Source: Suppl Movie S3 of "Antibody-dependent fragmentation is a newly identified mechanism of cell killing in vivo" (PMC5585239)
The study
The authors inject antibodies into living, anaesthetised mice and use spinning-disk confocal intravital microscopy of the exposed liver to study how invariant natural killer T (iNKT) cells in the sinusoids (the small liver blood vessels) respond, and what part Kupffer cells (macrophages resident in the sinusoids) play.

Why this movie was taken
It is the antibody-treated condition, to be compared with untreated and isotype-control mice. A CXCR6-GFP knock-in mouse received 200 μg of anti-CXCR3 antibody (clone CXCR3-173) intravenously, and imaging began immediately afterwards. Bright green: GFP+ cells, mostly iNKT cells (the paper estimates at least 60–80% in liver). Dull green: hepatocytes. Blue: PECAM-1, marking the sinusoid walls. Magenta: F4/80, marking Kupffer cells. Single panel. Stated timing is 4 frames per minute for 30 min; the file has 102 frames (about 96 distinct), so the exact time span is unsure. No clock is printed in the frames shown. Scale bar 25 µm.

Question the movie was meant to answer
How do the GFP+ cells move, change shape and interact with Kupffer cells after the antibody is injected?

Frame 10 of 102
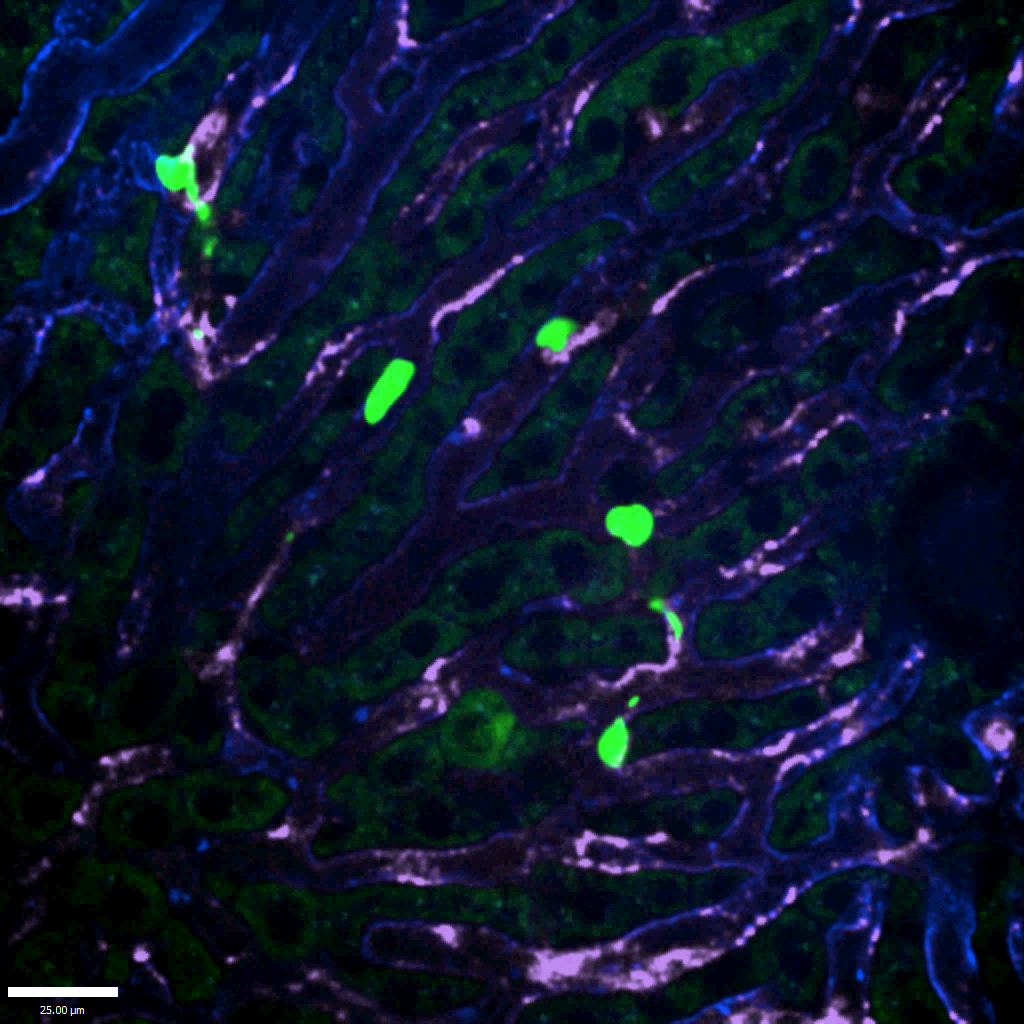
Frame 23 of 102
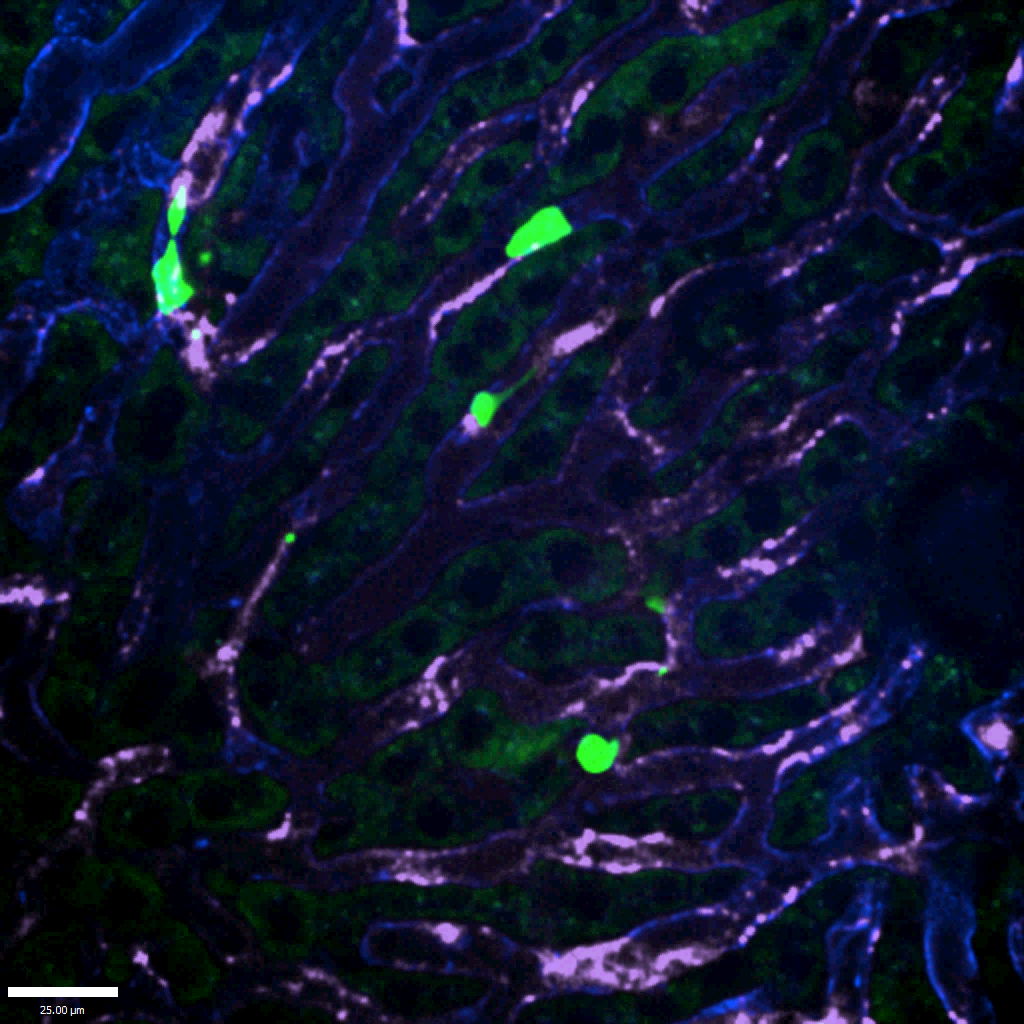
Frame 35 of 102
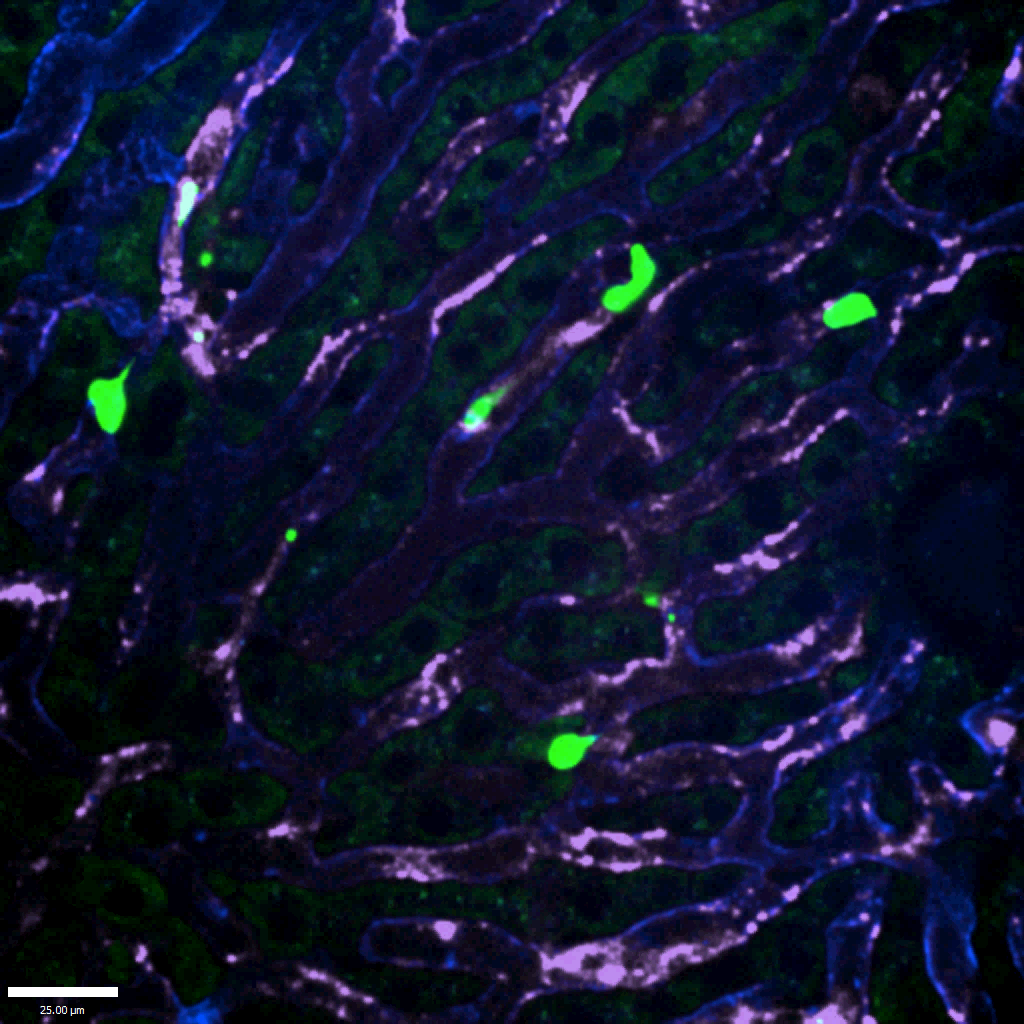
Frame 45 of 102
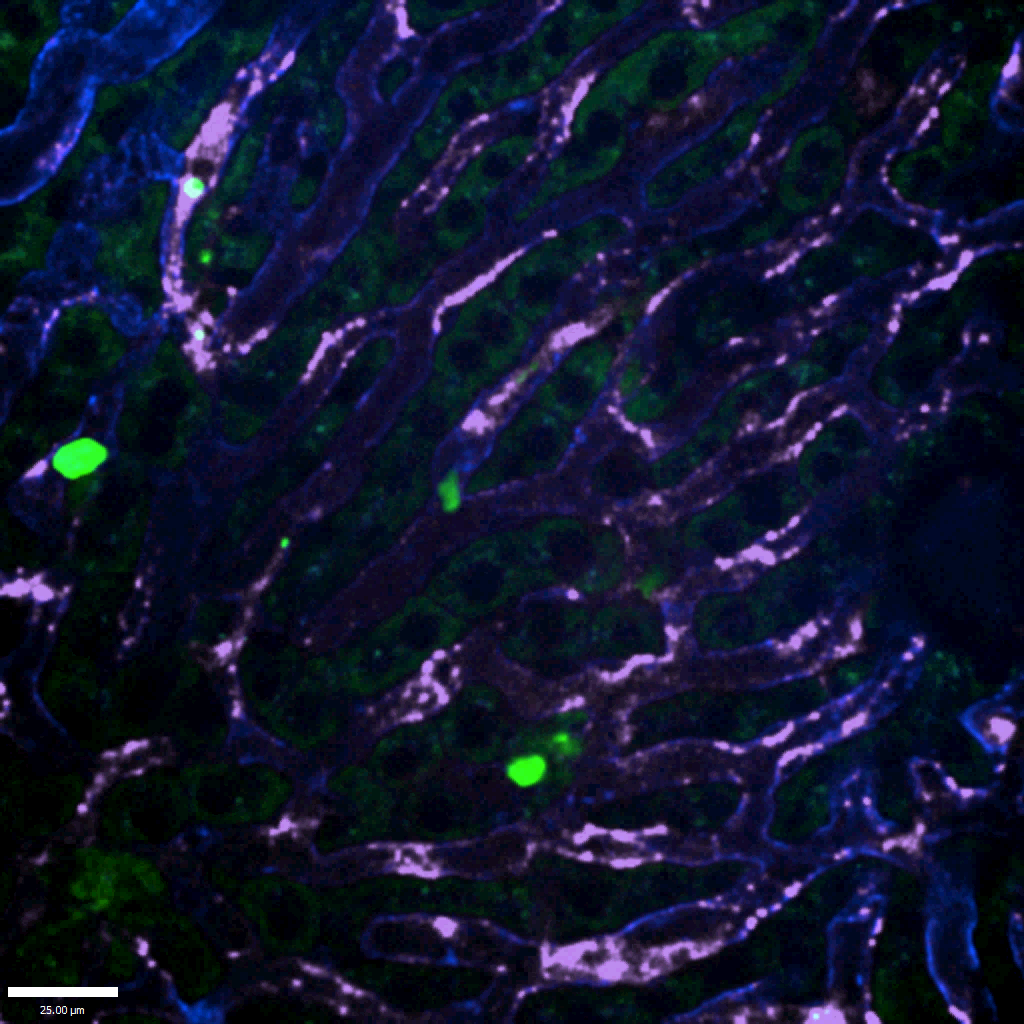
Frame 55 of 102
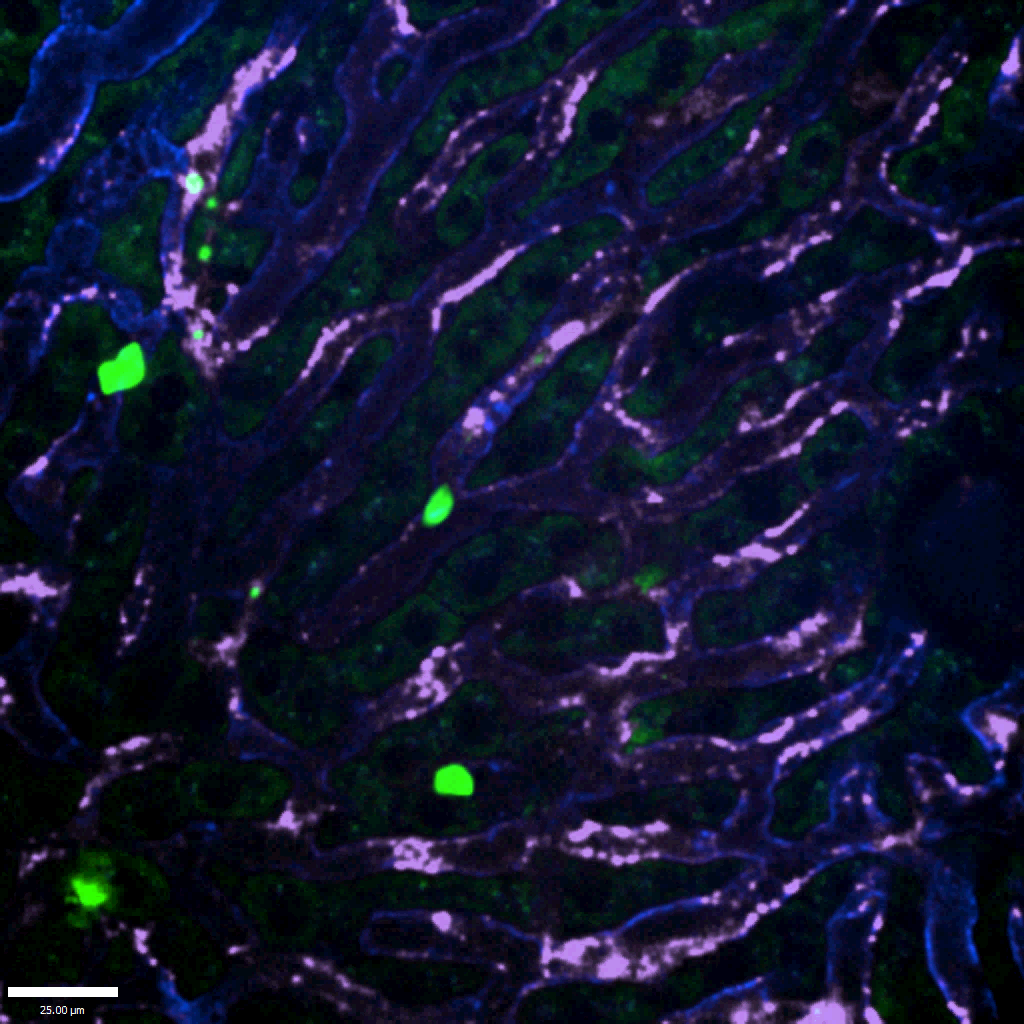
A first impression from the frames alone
A crawling GFP+ cell is drawn into a dumbbell and loses a lobe of about a quarter of its area to a Kupffer cell, yet keeps crawling. Seen: the front body advances while the rear stays on F4/80 signal. A continuous neck thins to under about 1 µm and disappears around frame 24. The rear lobe then rounds to about 4–5 µm at the edge of the Kupffer cell while the body crawls away. Established: macrophage Fc receptors can strip antibody-coated membrane (trogocytosis), usually as small pieces. Inference: this piece is large and carries cytoplasmic GFP, so the event looks more like tearing a cell in two than nibbling membrane. The survivor's continued motility suggests it kept its nucleus and resealed. A second cell hidden behind the first is less likely, because the neck was continuous.

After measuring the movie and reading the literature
Liver macrophage keeps a chunk of crawling cell
In one antibody-treated mouse liver, one crawling immune cell is drawn out against a macrophage, leaves about a fifth to a quarter of its visible area behind and crawls on; the source paper shows this very event in its Figure 2d and names it antibody-dependent fragmentation.

What cannot be tested comes first. This file has no nuclear dye, no membrane label and saturated green in one plane, so nuclear retention, resealing and lost volume stay inference, and Fc dependence rests on the paper.

The event itself is real, one event in one cell. The GFP+ cell moves down the upper-left sinusoid with its tail on F4/80 signal. It is one object through frame 22, stretching to 28 µm. The neck is about 2 µm in frames 21-22, a dim bridge in 23 and gone in 24. The lobe is 22-24% of projected area at that moment. F4/80 signal then overlaps it, and it remains to the last frame while the body travels about 66 µm off and returns. Two overlapping cells or a neck out of focus fit poorly. Area is a weak proxy: the same cell reads 51 to 106 µm² as its shape changes, and the lobe halves in area.

Repeats are thinner than the headline. S2 shows a tear followed frame by frame, but of only about 2-5 µm². S4 is the same event enlarged. So a lobe this large is seen once. In untreated, isotype and deglycosylated movies, 0 of 13 detected splits persisted as this one did, but the detector misses dim pieces such as S2's. Untreated S1 also holds two small green bodies of unknown origin, so a small green body alone does not prove a tear.

The first reader's interpretation is the authors' own. Figure 2a boxes this cell, and Figure 2d follows it with a 6-minute inset of the dumbbell. The text says Kupffer cells rip large fragments from the trailing end of motile cells, sometimes almost as large as the remainder, and separates this from trogocytosis. Most of the proposed checks are already there: isotype (Figure 2), 3D (Figure 3e), Kupffer removal and Fc block (Figure 4), crawling dependence (Figure 5), deglycosylation (Figure 7). Nearest outside work is tail-directed stripping of rituximab in small puncta in vitro (PMC3022012).

All that is left unreported is the area fraction and one return passage over the same Kupffer cell without a new lobe. The discussion says second passages often tear again, and one case could be chance.

Verdict: confirmed, and already published with this exact cell. Low interest as a new finding.

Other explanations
1) Two cells overlapping, then parting: about 3%. For: area rises from 51-81 to 94-106 µm² before the split, although stretching into plane also does that. Against: smooth single neck, lobe well below cell size, does not crawl off. 2) Neck out of focus, lobe still attached: about 2%. Against: body goes about 66 µm away and returns while the lobe stays. 3) Antibody-independent shedding: about 2%. For: untreated S1 has two compact green bodies, one about 8.7 µm² from frame 83 and one at frame 1; neither is seen being torn. Against: no persistent split among 13 control splits, paper scores zero. 4) Ordinary small-bit trogocytosis: poor fit for a lobe several µm across with cytosolic GFP, though S2's 2-5 µm² piece is nearer that range.

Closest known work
PMC5585239 (source, opened and read): same cell, event and interpretation. Left as new: only the area fraction and the uneventful return passage. PMC3022012 (opened, passages read): macrophages take rituximab from B-cell uropods; same tail-concentrated antigen, but small puncta "rather than large fragments", in vitro. PMC5048169 (opened, passages read): Kupffer cells engulf anti-CD20-coated circulating B cells; differs, phagocytosis. PMC12716991 and its preprint PMC11838726 (abstract in search only, not opened): target cortical tension biases macrophages between trogocytosis and phagocytosis.

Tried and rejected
Second tear on the return passage: none; body 59-72 µm² (frames 49-56) and 65-70 (frames 73-78), with swings to 89 between. Codec or splice jump at the split: none at frames 23 and 24. Compact-body census: finds this lobe and S2's fragment, none in S5, two in S1 (one examined, rising into focus), one in S8 which is a cell passing in and out of focus. Split detector: finds this tear, misses S2's dim one; the S5 split lasting 5 of 10 frames was not viewed closely. Faint green specks in an isotype S5 Kupffer cell are below the detector's cut and not interpretable. S6, S7 not opened (limit of five). Nuclear position, membrane resealing and GFP volume cannot be tested from these files.

